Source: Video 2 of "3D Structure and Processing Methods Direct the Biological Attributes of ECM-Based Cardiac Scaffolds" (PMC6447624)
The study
The authors decellularise pig left ventricle and make three scaffolds from the same matrix: a patch cut directly from it (D-patch), an electrospun patch (ES-patch) and an injectable hydrogel crosslinked with genipin. They compare their composition, structure, mechanics and how human cells behave on them.

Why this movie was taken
It is one of three videos, cited together, of cardiomyocytes derived from human induced pluripotent stem cells, seeded on the scaffolds (30,000 per well of a 96-well plate) at day 17–21 of differentiation. The caption does not name the scaffold; if the videos follow the paper's usual order, this is the ES-patch, but that is unsure. Single panel, greyscale, apparently transmitted light; no fluorescent marker is mentioned. The paper does not identify the dark and pale areas. No clock or scale bar is shown; frame interval, time after seeding and magnification are not stated. About 129 of the 259 frames are distinct.

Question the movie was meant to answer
Do the cardiomyocytes on this scaffold show contractile activity without applied stimulation, and if so where and with what timing across the field?

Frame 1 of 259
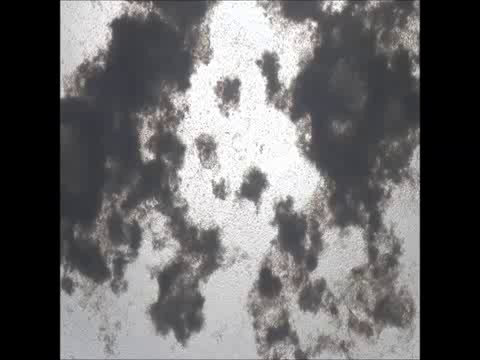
The system is a population of human iPSC-derived cardiomyocytes seeded on decellularised pig ventricular matrix, which offers them collagen-rich adhesion sites and a load to pull against. At days 17–21 of differentiation such cells are still immature, and in other work they usually beat without a pacemaker: spontaneous depolarisation, driven by pacemaker currents and calcium leaking from internal stores, opens L-type calcium channels, and the calcium rise, amplified by store release, makes sarcomeres shorten. Where gap junctions join neighbours, one focus can trigger the rest, so timing across the field would test whether the cells act as one electrical unit or as separate islands. Shared timing alone would not prove coupling, however, because a contracting cluster can also drag passive matrix or cells with it.

At this moment the cells and matrix form thick, light-blocking masses with ragged edges, bordering thinner, finely granular areas that hold a few isolated clumps. The masses are probably cell aggregates, folded or dense matrix, or both; transmitted light cannot separate them, and no single cell or striation is resolved. One frame cannot show whether anything is contracting. The evidence to look for is repeated, reversible displacement of clump edges and of the granular areas between them.

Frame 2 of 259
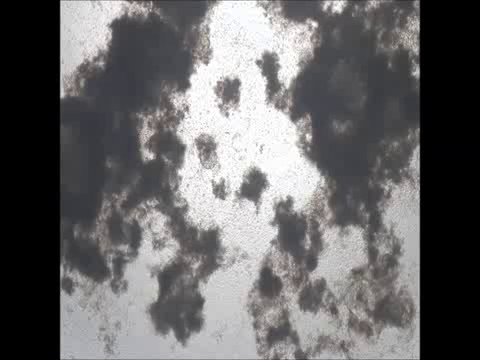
The cardiomyocytes probably begin a contraction within this single step. The mass that carries a loop of loose material draws the loop and the clump hanging below it toward its own body, and the opposite mass pulls in the edge that faces the pale window, together with the strands beneath it. The movements are tiny, at most about 0.3% of the field's width, but they are coherent along each border. The central clump, its spike and the other isolated clumps stay in place between the two, so the field has not simply slid.

Sarcomeres shortening inside both masses would produce this, because each mass gathers toward itself; a single mass dragging passive matrix would be expected to move everything toward one place. Calcium entering the cells and released from their stores is the likely trigger, though nothing here reports calcium. A recoil must follow before this can be called a beat, and one step cannot show which mass moved first.

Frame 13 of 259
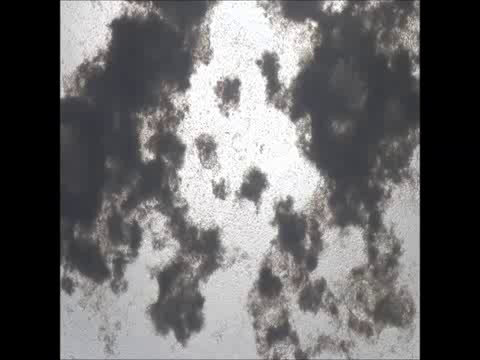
The cardiomyocytes complete a beat: the pull that appeared at frame 2 peaks and then springs back. The opposite mass gathers in its window-facing edge and its upper border most strongly around frames 5 to 8, whereas the loop, the hanging clump and the strands already start to slacken at frame 7. All of them recoil at frame 9 and are back at rest by frame 13. The central clump and its spike hardly move throughout.

The return makes a contraction much likelier than settling or remodelling. In other work, relaxation follows as calcium is pumped back into stores and out of the cell, crossbridges detach, and stretched matrix and cytoskeleton pull the tissue back. The earlier slackening of the loop side suggests the two masses are slightly out of step. If playback is near real time, which is not stated, the twitch lasts a few hundred milliseconds, similar to contraction plus relaxation measured in single iPSC-derived cardiomyocytes (PMC3984432).

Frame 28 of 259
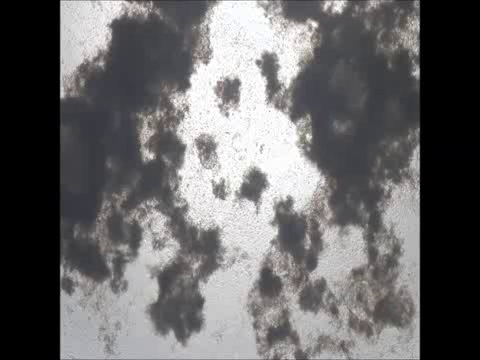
The cardiomyocytes rest and then fire again, this time revealing an order. Both masses stay relaxed until frame 23. At frame 24 the far border of the loop-bearing mass, at the end away from the loop, is tugged first; by frame 26 the loop and hanging clump are fully drawn in while the opposite mass has moved much less; by frame 28 the opposite mass has pulled in its window-facing edge and the strands below it.

The second pull begins about 23 frames after the first, or somewhat under a second if playback is near real time, which is not stated. That fits spontaneous pacing. The sequence could reflect excitation arriving at the loop-bearing mass first and crossing to the other through bridging cells, two pacemakers with a small offset, or slower shortening in the thicker opposite mass. In hiPSC-cardiomyocyte sheets, the order of contraction need not match the order of excitation (PMC7511828), so the mechanical lead does not by itself locate the pacemaker.

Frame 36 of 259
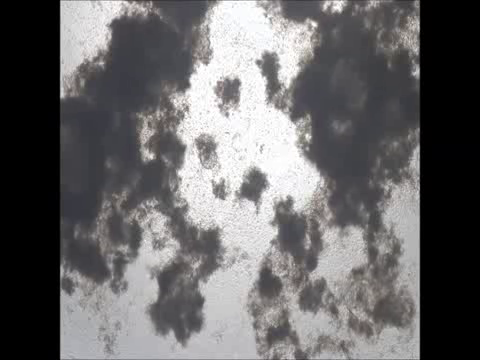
The cardiomyocytes relax from this second beat, and not everywhere at once. The strands below the opposite mass and the window-facing border of the loop-bearing mass give up much of their pull at frame 30, while the edge of the opposite mass stays drawn in until frame 33, lets go at frame 34 and is back at rest at frame 36. The loop, first pulled straight toward its mass, swings sideways before settling, probably because neighbouring groups of cells shorten and relax at slightly different moments.

The opposite mass both pulled late and lets go late, which is what a delayed activation would give. A slower twitch or slower calcium removal there would also prolong its hold. The isolated clumps keep their places, so they either rest on the substrate or have no firm mechanical link to the contracting masses.

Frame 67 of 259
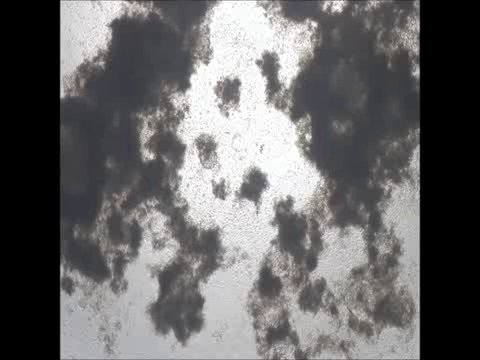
The cardiomyocytes pace again, and the loop-bearing mass repeats its lead. At frames 44 to 47 its far border is tugged and the loop is drawn in weakly, about 20 frames after the previous beat began, while the opposite mass stays at rest. Everything is then relaxed until frame 67, when the loop and hanging clump are pulled in fully and the opposite mass has scarcely started to move.

The far border moves in the same direction as at frame 24, so this is probably the same early phase of the beat. At frame 44 the later phases are missing: either the excitation failed to reach the rest of the tissue, or the recording, which holds many frames unchanged, skipped them. The second is likelier, because the picture is frozen for several frames on either side. A delay between masses, rather than a simple drag of one by the other, is supported by the loop side shortening while the opposite side is still slack.

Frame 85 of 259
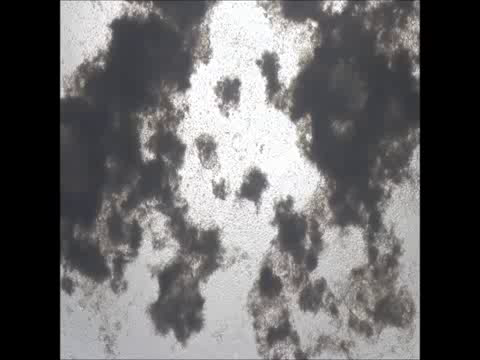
The cardiomyocytes relax and beat once more. The pull on the loop and hanging clump seen at frame 67 is held through frame 70 in near-identical frames and gone at frame 71. Both masses then rest until frame 82, when the loop-bearing mass draws in its loop and hanging clump again and the opposite mass pulls in its edge to a smaller extent; by frame 85 that edge has moved a little further while the loop is already at full pull.

The loop side again looks further through its contraction than the opposite side. This pull appears about 15 frames after the previous one, sooner than the earlier spacing of some 20 to 23, so the pacing could be irregular. The recording refreshes unevenly, though, and a few frames of error in when a pull is shown would explain it equally well.

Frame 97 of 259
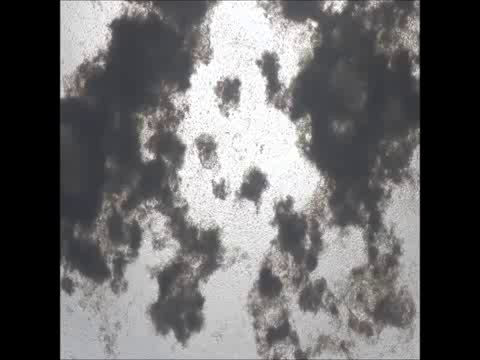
The cardiomyocytes finish this contraction with the opposite mass again last to let go. Both masses stay pulled in through frame 91. At frame 92 the loop, the hanging clump and the strands have recoiled almost completely, while the window-facing edge of the opposite mass keeps about half its pull and its upper border stays displaced, and this remnant is still present at frame 97.

The same order as in the earlier beat, loop side early and opposite side late, favours a repeatable delay in activation or a slower twitch in the opposite mass over chance. Thicker tissue could relax more slowly because it must recoil against more load, or because its cells clear calcium more slowly; the movie cannot say which. The plateau itself says little about how long the cells stayed contracted, because most of these frames repeat their neighbours.

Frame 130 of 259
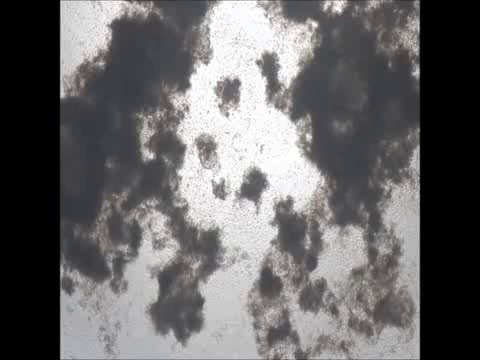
The cardiomyocytes relax, then show a late-phase pull and a full beat. The opposite mass lets go at frame 98 and both masses rest until frame 114. From frame 115 to 122 the opposite mass alone is pulled in at its window-facing edge and upper border, to more than half of its strongest displacement, while the loop is close to rest. After a short relaxation, frame 130 shows both masses fully contracted, with the strands below the opposite mass drawn in too.

The pull at frame 115 resembles the late stage of earlier beats, when the loop side had already recoiled, so it is probably the end of a beat whose start was not recorded. A separate beat of the opposite mass alone cannot be excluded. The central clump and its spike still do not follow either mass, which argues against any shift of the whole preparation.

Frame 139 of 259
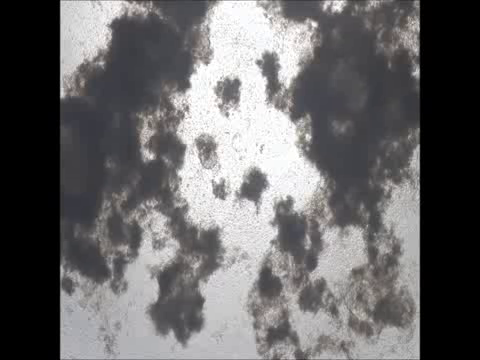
The cardiomyocytes hold and then release a contraction of both masses. From frame 130 to 138 the opposite mass keeps its window-facing edge drawn in, the strands beneath it are displaced with it, and the loop and hanging clump stay pulled toward the loop-bearing mass. At frame 139 all of them recoil nearly to rest in a single step.

This looks like relaxation after a beat, with crossbridges detaching as calcium falls and the stretched matrix returning the edges to their resting places. The apparent simultaneity of release is not informative, because the frames between 130 and 138 are almost unchanged and the lag between masses seen before would fit inside the gap. The edges return to within a small fraction of the pull, so the matrix here behaves elastically over a beat, with no visible lasting stretch.

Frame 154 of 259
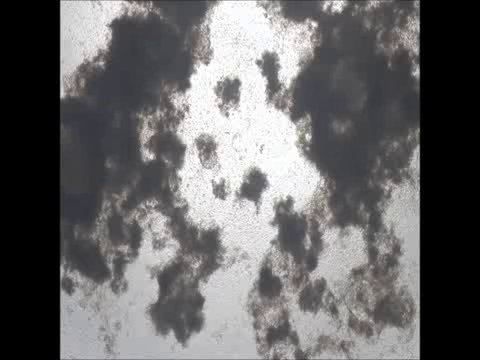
The cardiomyocytes stay relaxed through these 15 frames. After the recoil at frame 139, the edge of the opposite mass, the strands below it, the loop and the hanging clump all hold their resting positions, and none begins a new pull by frame 154.

This is a diastolic interval: in other work, calcium is then low and pacemaker currents or leak from internal stores bring the membrane back toward threshold. The earlier beats, spaced about 20 to 23 frames where their starts were caught, make a pause of this length ordinary rather than a sign of failing cells. The fine texture of the fringes changes without moving their borders, as image compression would do, and that now stands apart from the coherent edge movements of the beats.

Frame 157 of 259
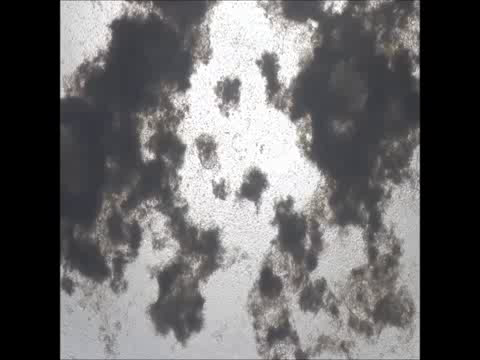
The cardiomyocytes contract again: at frame 157 both masses are pulled in. The opposite mass draws back its window-facing edge and its upper border as far as in any beat so far, about 0.3% of the field's width at the most mobile part, and the loop moves toward the loop-bearing mass. The isolated clumps in the window stay put, moving less than a tenth as much as the most mobile border.

The image is redrawn at this step, but redrawing cannot explain borders that shift in consistent directions and match the pattern of earlier beats. The hanging clump is already less displaced than at the start of earlier beats while the opposite mass is at its fullest, so the frame probably catches the beat partway through, after the loop side has passed its peak. The onset, and so the delay between masses, was not shown here.

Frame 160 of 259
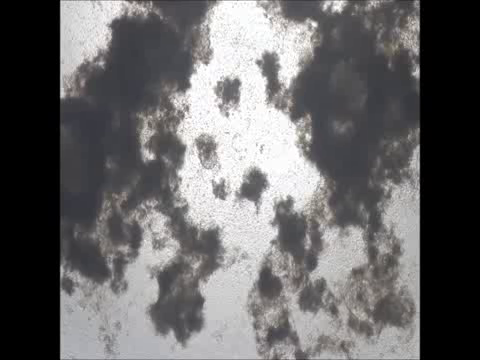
The cardiomyocytes relax: between frames 159 and 160 both masses let go. The opposite mass returns its window-facing edge, its upper border and the strands below it to their resting places, and the loop recoils by the same step. Because the edges come back along the path they left, the change at frame 157 was a twitch and its release, and not a redrawing of the picture.

Shortening and recoil of this kind require cells that grip the matrix and a matrix, or neighbouring tissue, elastic enough to store and return the strain. The speed of release cannot be measured from one step. The isolated clumps and the central clump's spike neither joined the contraction nor its release, so they are probably not tied to the masses by anything stiff.

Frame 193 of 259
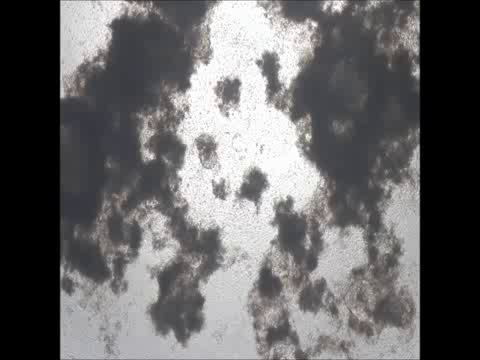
The cardiomyocytes rest and then show the tail of another beat. Both masses are relaxed until frame 175. From frame 176 to 183 the opposite mass is pulled in at its window-facing edge and upper border, to roughly half its usual peak, while the loop, the hanging clump and the strands are at or near rest. The opposite mass lets go at frame 184 and all is relaxed to frame 193.

This repeats the pattern of frames 115 to 122, so it is probably the late phase of a beat, with the loop side already recoiled and its earlier pull lost between refreshes. The alternative, that the opposite mass sometimes beats by itself, would mean it has its own pacemaker or that conduction from the loop side had failed. Either way, the two masses do not move as one rigid piece, since one can be displaced while the other is slack.

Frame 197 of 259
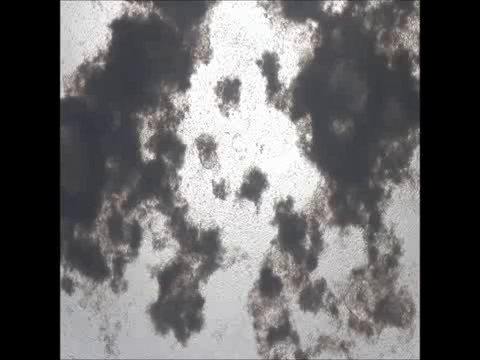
The cardiomyocytes start a new beat, and its first steps are visible. At frame 195 only the far border of the loop-bearing mass is tugged, in the same direction as at frames 24 and 44. By frame 197 the loop and hanging clump are drawn in and the opposite mass has begun to pull back its edge.

The same site has now moved first in each beat whose onset was caught, which suggests that activation regularly begins in or near the loop-bearing mass, perhaps beyond the edge of the field, and reaches the opposite mass later. A stable pacemaker region with conduction from it would give that order. Contraction order can differ from electrical order in these cells, however, and the earliest border might simply be the part that is easiest to move.

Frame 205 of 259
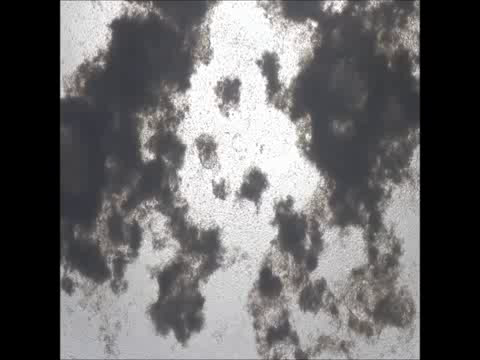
The cardiomyocytes peak and relax in the order seen before. The opposite mass reaches its fullest pull at frames 199 to 203. At frame 202 the window-facing border of the loop-bearing mass and the strands below the opposite mass have largely slackened while the opposite mass is still drawn in; it lets go at frame 204, and by frame 205 only a small remnant of its pull remains.

The staggered release is expected if the loop side was activated first and both masses have similar twitches, or if the opposite mass relaxes more slowly. The strands below the opposite mass let go before its edge, so timing differs within this side too, perhaps because separate cell groups pull on the strands. Tone also changes across unconnected masses at frame 205, which is compression and does not alter the borders.

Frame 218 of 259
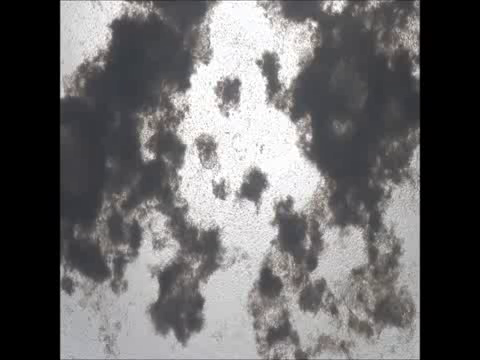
The cardiomyocytes rest and then fire again. The last remnant of pull in the opposite mass fades by about frame 210. At frames 216 and 217 the far border of the loop-bearing mass starts to move, and at frame 218 the loop and hanging clump are fully drawn in while the opposite mass is only about half way.

This beat begins about 21 frames after the one at frame 195, close to the earlier spacing. If playback is near real time, at 25 to 30 frames per second, that would be about 70 to 85 beats per minute, a plausible spontaneous rate for these cells, but the frame interval is not stated. The order far border, loop, opposite mass is the same as before. Such constancy fits one dominant focus capturing the rest through gap junctions; stretch passed along the matrix could also help to time the second mass, since mechanical communication between beating aggregates is reported elsewhere (PMC8313529).

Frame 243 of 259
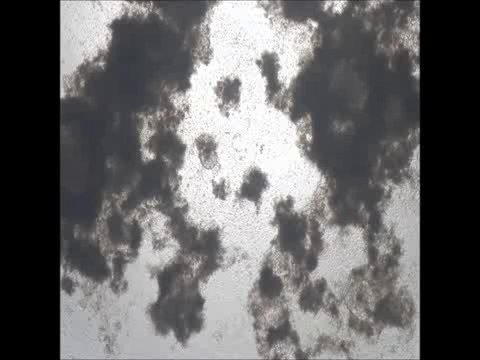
The cardiomyocytes complete one beat and begin the next, giving the clearest view of the delay between masses. The opposite mass reaches its full pull around frames 220 to 223, lets go from frame 224, and both masses are at rest by frame 229. At frame 237 the loop and hanging clump are drawn in fully, yet the opposite mass does not move until frame 241; by frame 243 it too is at its peak.

The loop side therefore leads by up to four frames, although held frames make two to four a safer range, or roughly a tenth to a fifth of the beat interval. At 25 to 30 frames per second, an assumption, that would be about 0.1 s. Continuous well-coupled myocardium would usually conduct across a microscope field faster than this, so the path may be slow or winding, perhaps through sparse cells bridging the gap. In other work, fibroblasts joining cardiomyocyte networks slow propagation (PMC3123623). A slower onset of force in the opposite mass is the alternative.

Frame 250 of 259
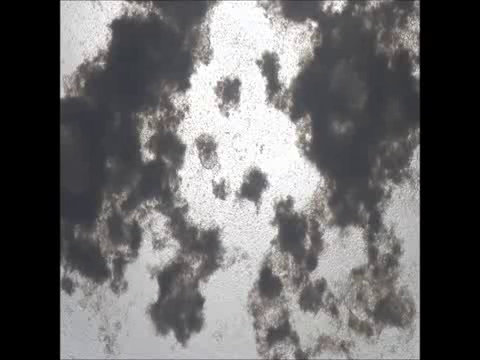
The cardiomyocytes relax from this beat, once more with the loop side ahead. At frame 246 the loop, the hanging clump and the strands have recoiled most of the way while the opposite mass is still clearly pulled in at its window-facing edge and upper border. That pull fades step by step through frame 248, and at frame 250 both masses are close to rest.

The gradual release, caught here in several steps, is what falling calcium and detaching crossbridges would give. The opposite mass has now been late to pull and late to let go in the same beat, so a delay in its activation explains both without requiring a slower twitch, although a slower twitch might add to it. The central clump keeps its distance from its small neighbour throughout.

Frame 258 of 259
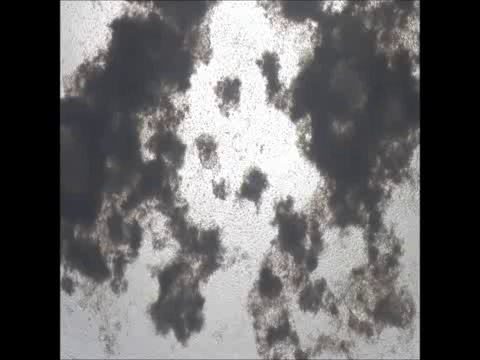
The cardiomyocytes end the movie by starting another beat. Both masses stay close to rest through frame 257. At frame 258 the loop and hanging clump are drawn toward the loop-bearing mass, about 21 frames after the pull at frame 237, while the opposite mass has not yet followed. The clip ends before it can be seen to do so.

Over the whole movie the cells therefore beat spontaneously and fairly regularly, with about 13 pulls shown in full or in part and about 21 to 22 frames between clear starts. The loop-bearing mass leads and the opposite mass follows in every beat whose onset is caught, while the isolated clumps stay passive. This suggests one dominant pacing region and delayed spread, but motion alone cannot separate electrical conduction from mechanical triggering or two loosely locked pacemakers. A calcium or voltage reporter, with one mass paced and the gap between them cut, would separate these.

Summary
Human iPSC-derived cardiomyocytes at this stage often beat unprompted in other work: the membrane depolarises spontaneously, calcium enters and triggers store release, sarcomeres shorten, and calcium removal lets them relax. Gap junctions can pass the beat between touching cells, while adhesion to matrix turns shortening into visible pull.

Here two thick masses of cells and matrix face each other across a pale window, and both contract and recoil repeatedly. The movements are small, no more than about 0.3% of the field's width, and easy to miss. The mass carrying a loop of loose material and a hanging clump draws them toward its body; the opposite mass pulls in its window-facing edge and upper border. About 13 beats are shown in full or in part, for example at frames 2, 28, 67, 85, 130, 157, 197, 218, 243 and 258, with rest between them. Where starts are caught, beats are about 21 to 22 frames apart. In those beats the loop-bearing mass moves first, and the opposite mass follows about two to four frames later and releases later. Separate texture changes, recurring every 12 frames, are compression.

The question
Yes: the cardiomyocytes contract without any applied stimulation being mentioned. Contraction is seen in both large masses, the loop and hanging clump of one, and the strands below the other. The isolated clumps in the window, including the one with the spike, hardly move. Timing is ordered: far border of the loop-bearing mass, then its loop and hanging clump, then the opposite mass (frames 24 to 28, 195 to 199, 216 to 222); frames 237 to 243 show the last two stages. At 25 to 30 frames per second, which is an assumption, the rate would be about 70 to 85 per minute and the delay about 0.1 s. The recording holds many frames unchanged, so some beats show only their early phase (frames 44 and 67) or late phase (frames 115 and 176), and beat-to-beat regularity, twitch duration and exact delay cannot be measured well. Nor does the movie show whether the masses are electrically coupled: in hiPSC-cardiomyocyte sheets, contraction order need not match excitation order (PMC7511828). The result cannot be assigned confidently to the ES-patch.

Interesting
First, the opposite mass lags by perhaps a tenth to a fifth of a beat, yet keeps the same order. Slow conduction through sparse bridging cells would explain this, and in other work fibroblasts joining cardiomyocyte networks slow propagation (PMC3123623). Mechanical triggering, two loosely locked pacemakers, or slower force development are alternatives. I am confident of the lag and unsure of its cause; calcium imaging while pacing one mass, before and after cutting between them, would test it.

Second, the opposite mass is sometimes displaced while the loop side is slack (frames 115 to 122 and 176 to 183). This is probably the late phase of a beat whose start was not recorded, but independent beating or failed conduction is possible. A faster recording without held frames would decide.

Third, the isolated clumps stay almost still while tissue on both sides moves. They are probably resting on the substrate without a firm link to the masses, and any cardiomyocytes in them are either silent or too weak to show. My confidence is moderate for the missing link and low for what the clumps contain. Troponin, nuclear and collagen staining would identify them, and calcium imaging would show whether they fire.

